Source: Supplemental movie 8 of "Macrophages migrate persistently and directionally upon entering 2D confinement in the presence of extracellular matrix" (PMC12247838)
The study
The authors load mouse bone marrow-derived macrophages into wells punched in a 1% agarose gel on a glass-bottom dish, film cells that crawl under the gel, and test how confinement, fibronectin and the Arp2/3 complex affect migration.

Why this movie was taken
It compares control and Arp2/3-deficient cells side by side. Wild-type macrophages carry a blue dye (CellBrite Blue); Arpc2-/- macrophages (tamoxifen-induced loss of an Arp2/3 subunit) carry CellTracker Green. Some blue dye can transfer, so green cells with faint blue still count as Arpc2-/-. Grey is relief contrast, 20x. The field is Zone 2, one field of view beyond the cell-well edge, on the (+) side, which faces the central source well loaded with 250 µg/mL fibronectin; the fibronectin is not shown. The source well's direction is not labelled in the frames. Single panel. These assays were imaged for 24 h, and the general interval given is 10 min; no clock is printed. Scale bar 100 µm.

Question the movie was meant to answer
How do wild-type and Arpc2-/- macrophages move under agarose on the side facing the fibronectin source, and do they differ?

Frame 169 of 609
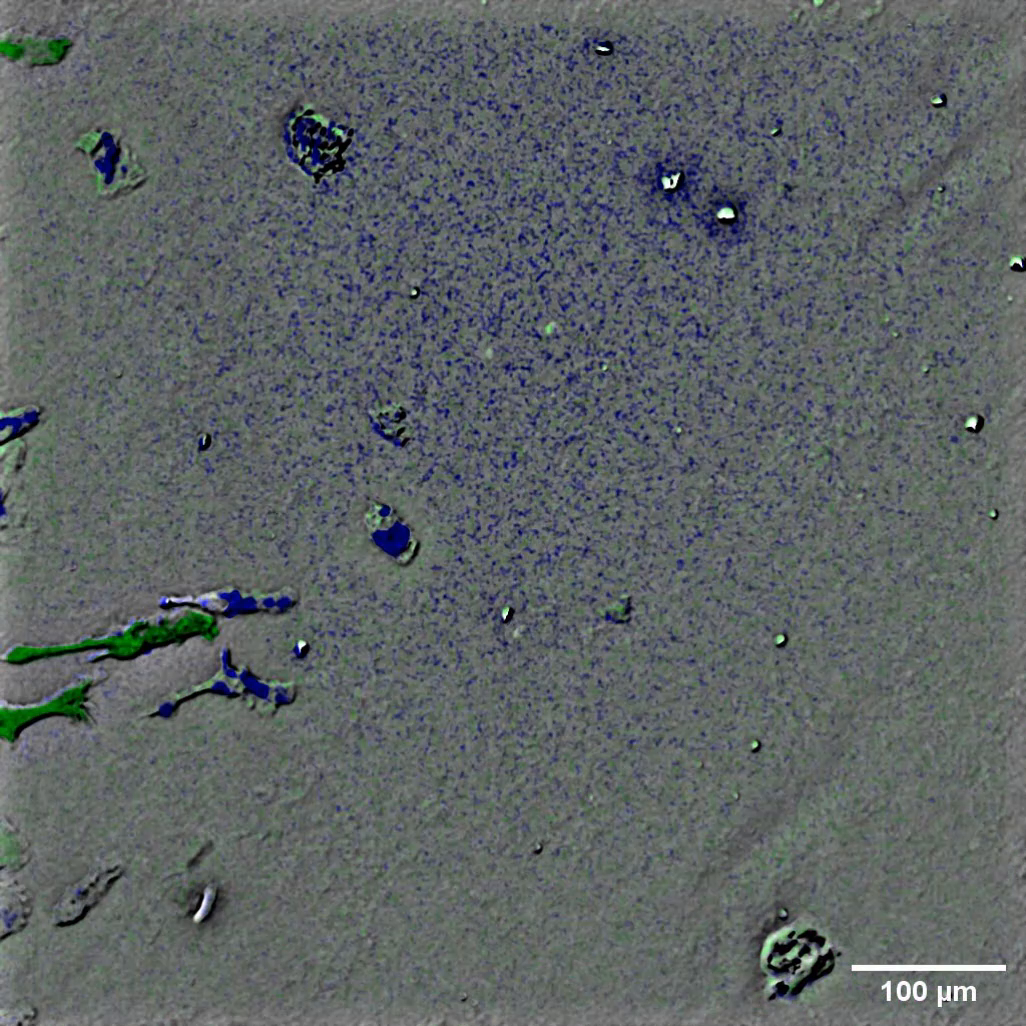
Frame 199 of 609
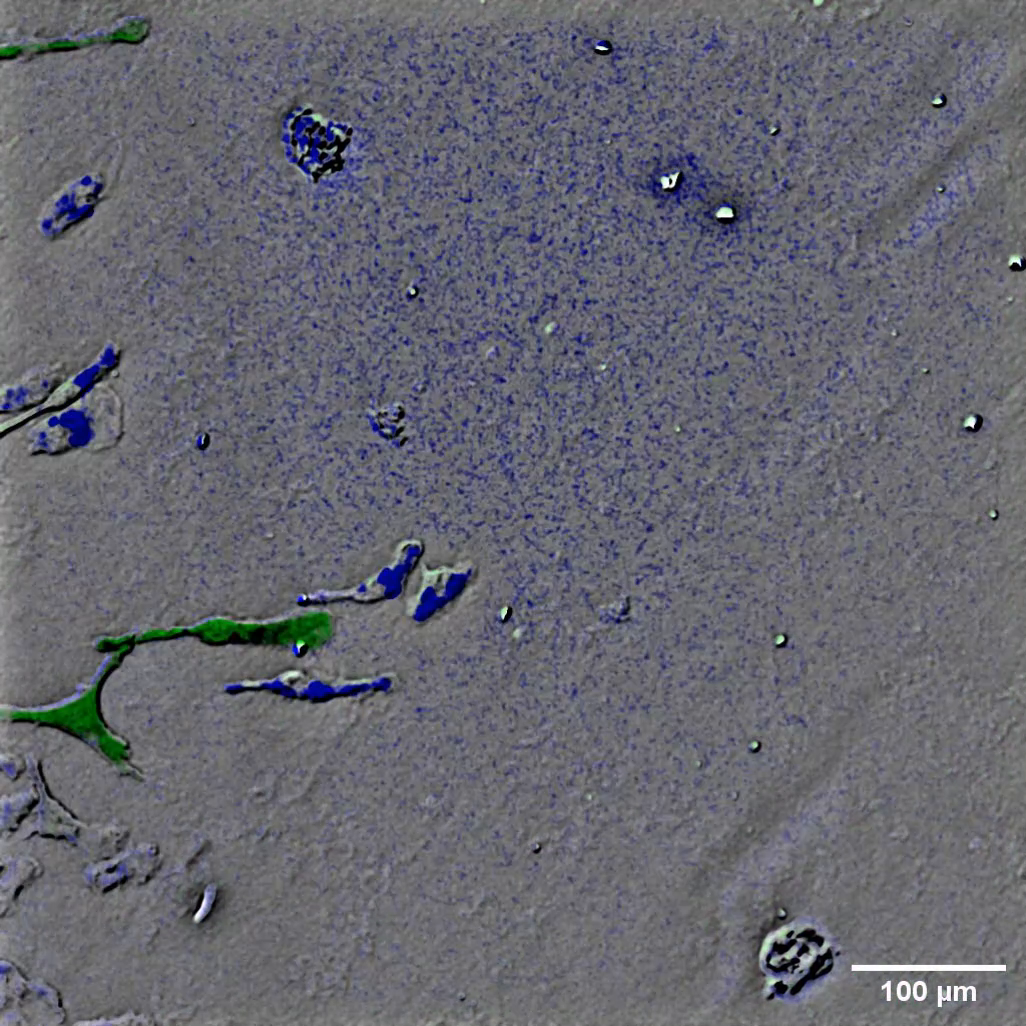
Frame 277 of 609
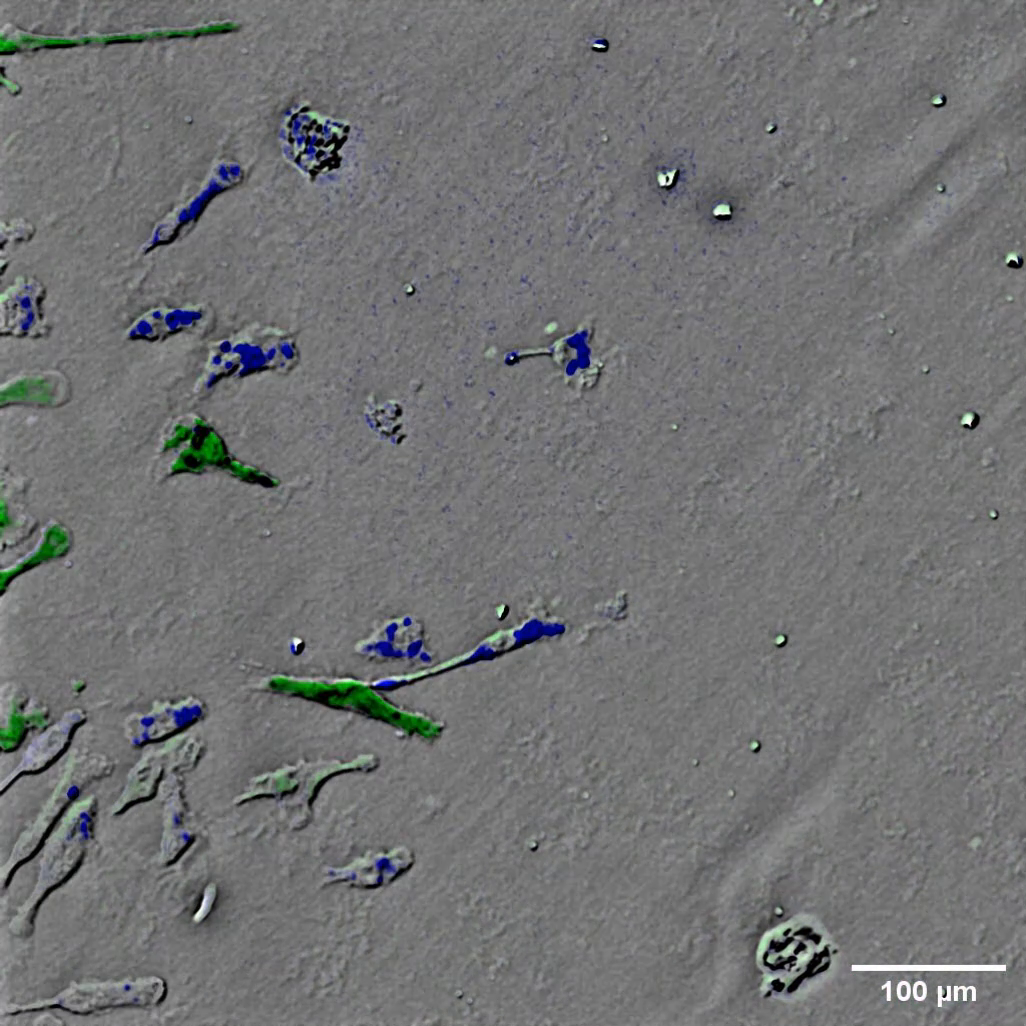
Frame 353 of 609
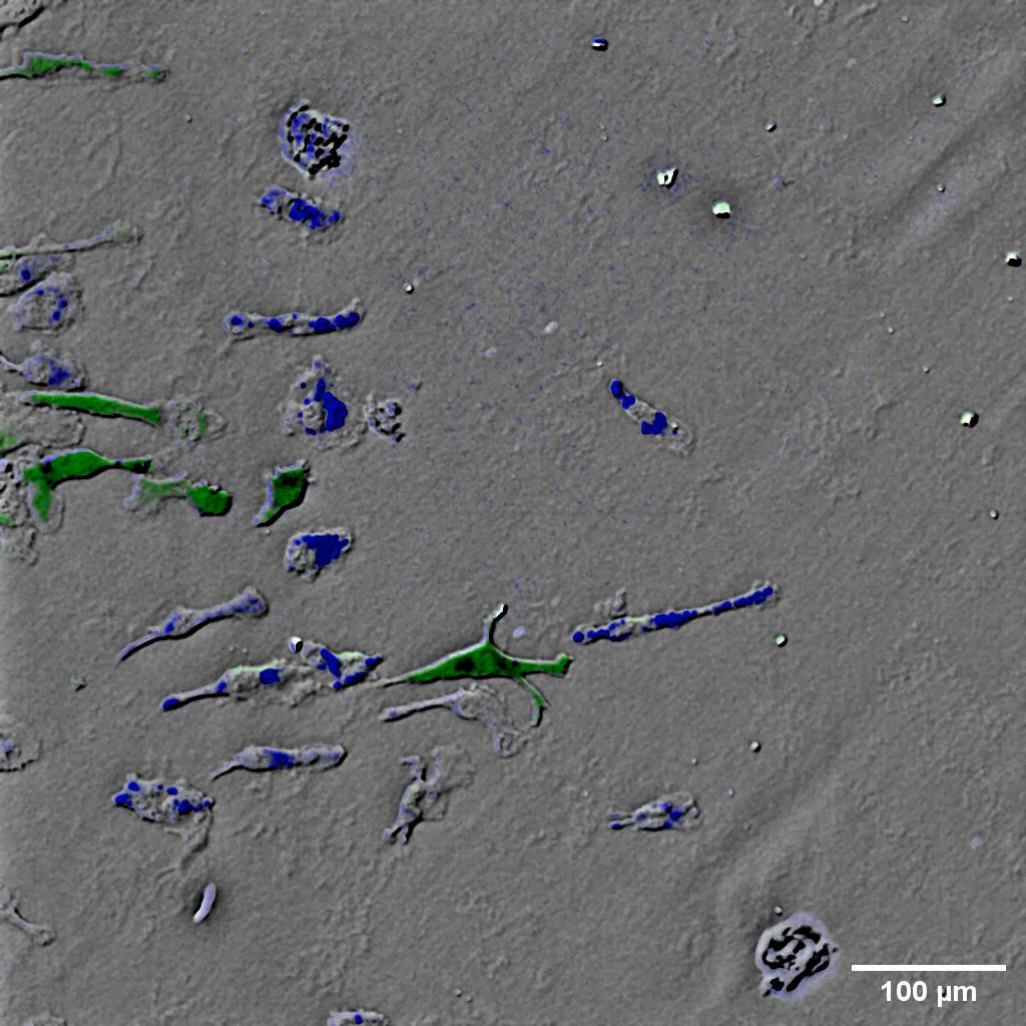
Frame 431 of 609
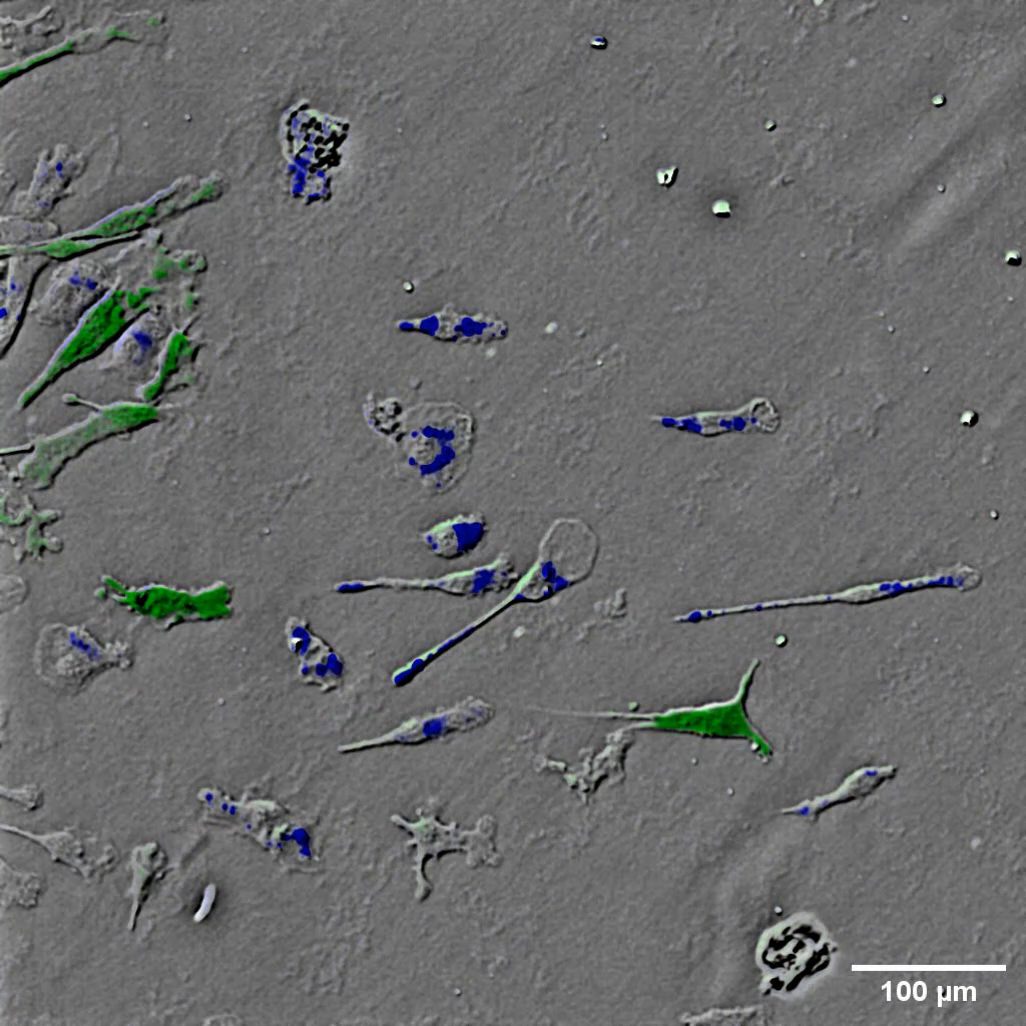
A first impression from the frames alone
An Arpc2-/- macrophage appears to pick up and remove a particle. Seen: the dark particle stays put from frame 1 to frame 260. The Arpc2-/- cell covers that spot at 277. A dark inclusion sits on or in the cell at 295, and CellBrite-like spots appear there at 312. At 329 a dark round body rides on an Arpc2-/- cell roughly 25-30 µm from the original spot. The spot is empty in later frames. The cell also lingers there for about 50 frames. Inference: it took up or dragged the particle, and handling it may explain the stall and reversal that the notes attribute only to polarity. Established: published work reports that Arp2/3 is dispensable for Fc-receptor phagocytosis in macrophages, so uptake is plausible, but uptake under a gel roof during migration would be notable. The bright refractile body nearby is contacted by several cells and never moves, so particles are not simply swept along.

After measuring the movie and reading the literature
Macrophage without Arp2/3 carries off a particle
One macrophage lacking the Arp2/3 complex, squeezed under a gel, touches a resting speck several micrometres across and carries it for hours, in or on its body; normal macrophages in the same experiment also remove specks.

First, what could not be tested. There is no depth or membrane signal, so internalisation stays inferred. One cell cannot show that a particle slows or turns a macrophage, and five events cannot compare genotypes.

Seen, in one Arpc2-/- cell and one particle: a speck about 8 x 11 µm in relief rests for the first 43% of the film, moving only with the drift of other debris. The cell turns, then touches it at frame 267. One unique image later, about 10 min, the speck lies within the cell outline. Its place is empty when next uncovered. A body of the same size, white streak and blue edge then travels with the cell, on its edge at 301-331, in a thin tail at 337-379, beside the body at 383-443: about seven hours. Images 277-289 and 297 are unreadable under the green overlay, and the body is not traceable after about 511.

Against strict phagocytosis, the body bulges beyond the green outline at 319-331. In the companion movie another Arpc2-/- cell holds its sphere outside its rear. I put internalisation at about 60%.

The behaviour is not confined to mutants. Over two movies, five bodies left after contact, three with Arpc2-/- cells and two with WT cells; six clearly contacted bodies stayed. The bodies were picked by eye, and one is tiny. Cells do not sweep away everything, though those that stay may be stuck.

The link to stalling is weak. The turn preceded contact. Body speed fell from 2.2 to 0.8 µm/min, but the cell was already slow at 259-263, sped up again, and paused later. A WT cell kept an elongated front after its capture.

The source paper reports no particle uptake in the text searched. Figure 3 and Supplemental Figure 5 plot only migration, gradient and knockout checks. By position, this cell is the red-arrow knockout example in Figure 3E: a caveat on that one illustration, not on the pooled data (KO+ n = 97).

The nearest paper opened is from the same laboratory: microglia-like cells take up IgG beads under agarose, less but still so with Arp2/3 inhibited, and then migrate persistently (PMC12486203). Arp2/3-deficient fly macrophages engulf debris (PMC7262594). What is new is only the combination of knockout, primary macrophages, unplanned particles and confinement, in three events: a new case of a known kind. Beads with inside-outside staining, depth imaging and per-genotype contact counts would settle the rest.

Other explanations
1) Bound and dragged, not internalised: about 35%; for and against as above. 2) The later dark body is the cell's own vacuole and the particle was lost: about 5%. Against: same size, streak and blue edge, no free particle nearby; for: unreadable images 277-289 and 297. 3) Drift, focus or splicing: under 2%; 10 of 12 other bodies stay put. 4) Passive sweeping by any passing cell: unlikely; of 11 bodies clearly contacted by cells in the two movies, 6 stay (main c, d, g, i; media-9 g, j) and 5 go; bodies picked by eye. c is touched by green cells and wrapped by a WT cell for about 80 file frames without moving. Those that stay may simply be stuck or embedded. 5) Handling caused the sideways run: rejected, the turn (241-263) precedes contact (267). Handling caused the stall: cannot tell. Body speed 2.2 µm/min before contact (6 steps) and 0.8 after (16 steps, 267-337) fits, but the cell was already at 0.2-0.6 at 259-263, was fast again at 263-271, and pauses recur later (0.7 µm/min at 409-507); one cell and a rough tracker. The WT cell of event b kept an elongated front after capture, against a general stall.

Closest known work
Nearest, opened in passages: PMC12486203, same laboratory. BV2 microglia-like cells phagocytose 2 µm IgG beads under 1% agarose; confinement raises uptake, CK-666 lowers but does not abolish it, and uptake is followed by more persistent migration needing Arp2/3. Same: agarose confinement, uptake plus migration, Arp2/3. Differs: cell type, inhibitor not knockout, opsonised small beads. It cites Rotty 2017 (not opened) that macrophages need Arp2/3 for iC3b but less for IgG uptake. PMC7262594, opened in passages: Arp2/3-deficient fly macrophages engulf debris, by filopodia under spatial constraint, and it states that Arp2/3-deficient mouse macrophages are phagocytic. Left as new: genetic Arpc2 loss, primary macrophage, unplanned several-µm target and gel confinement together, in 3 events. Not opened, search hits only: PMC12478418 (preprint of the first), PMC13076747, PMC12478391, PMC4819607.

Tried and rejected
Drift and splicing: rejected. Landmark H failed as drift reference (scores about 0.5; mis-centred), so the yellow circles in that picture are unreliable; landmarks B and C agree instead. Handover to the neighbouring green cell: rejected by the gap at 315-337. Blue signal as proof of internalisation: rejected, the particle was blue on one side before contact (max B-R 85-161), as is untouched debris l, and overlay scaling drifts. Particle as cause of the sideways run: rejected by timing. Genotype difference: dropped, 3 against 2 events without a contact denominator by genotype.

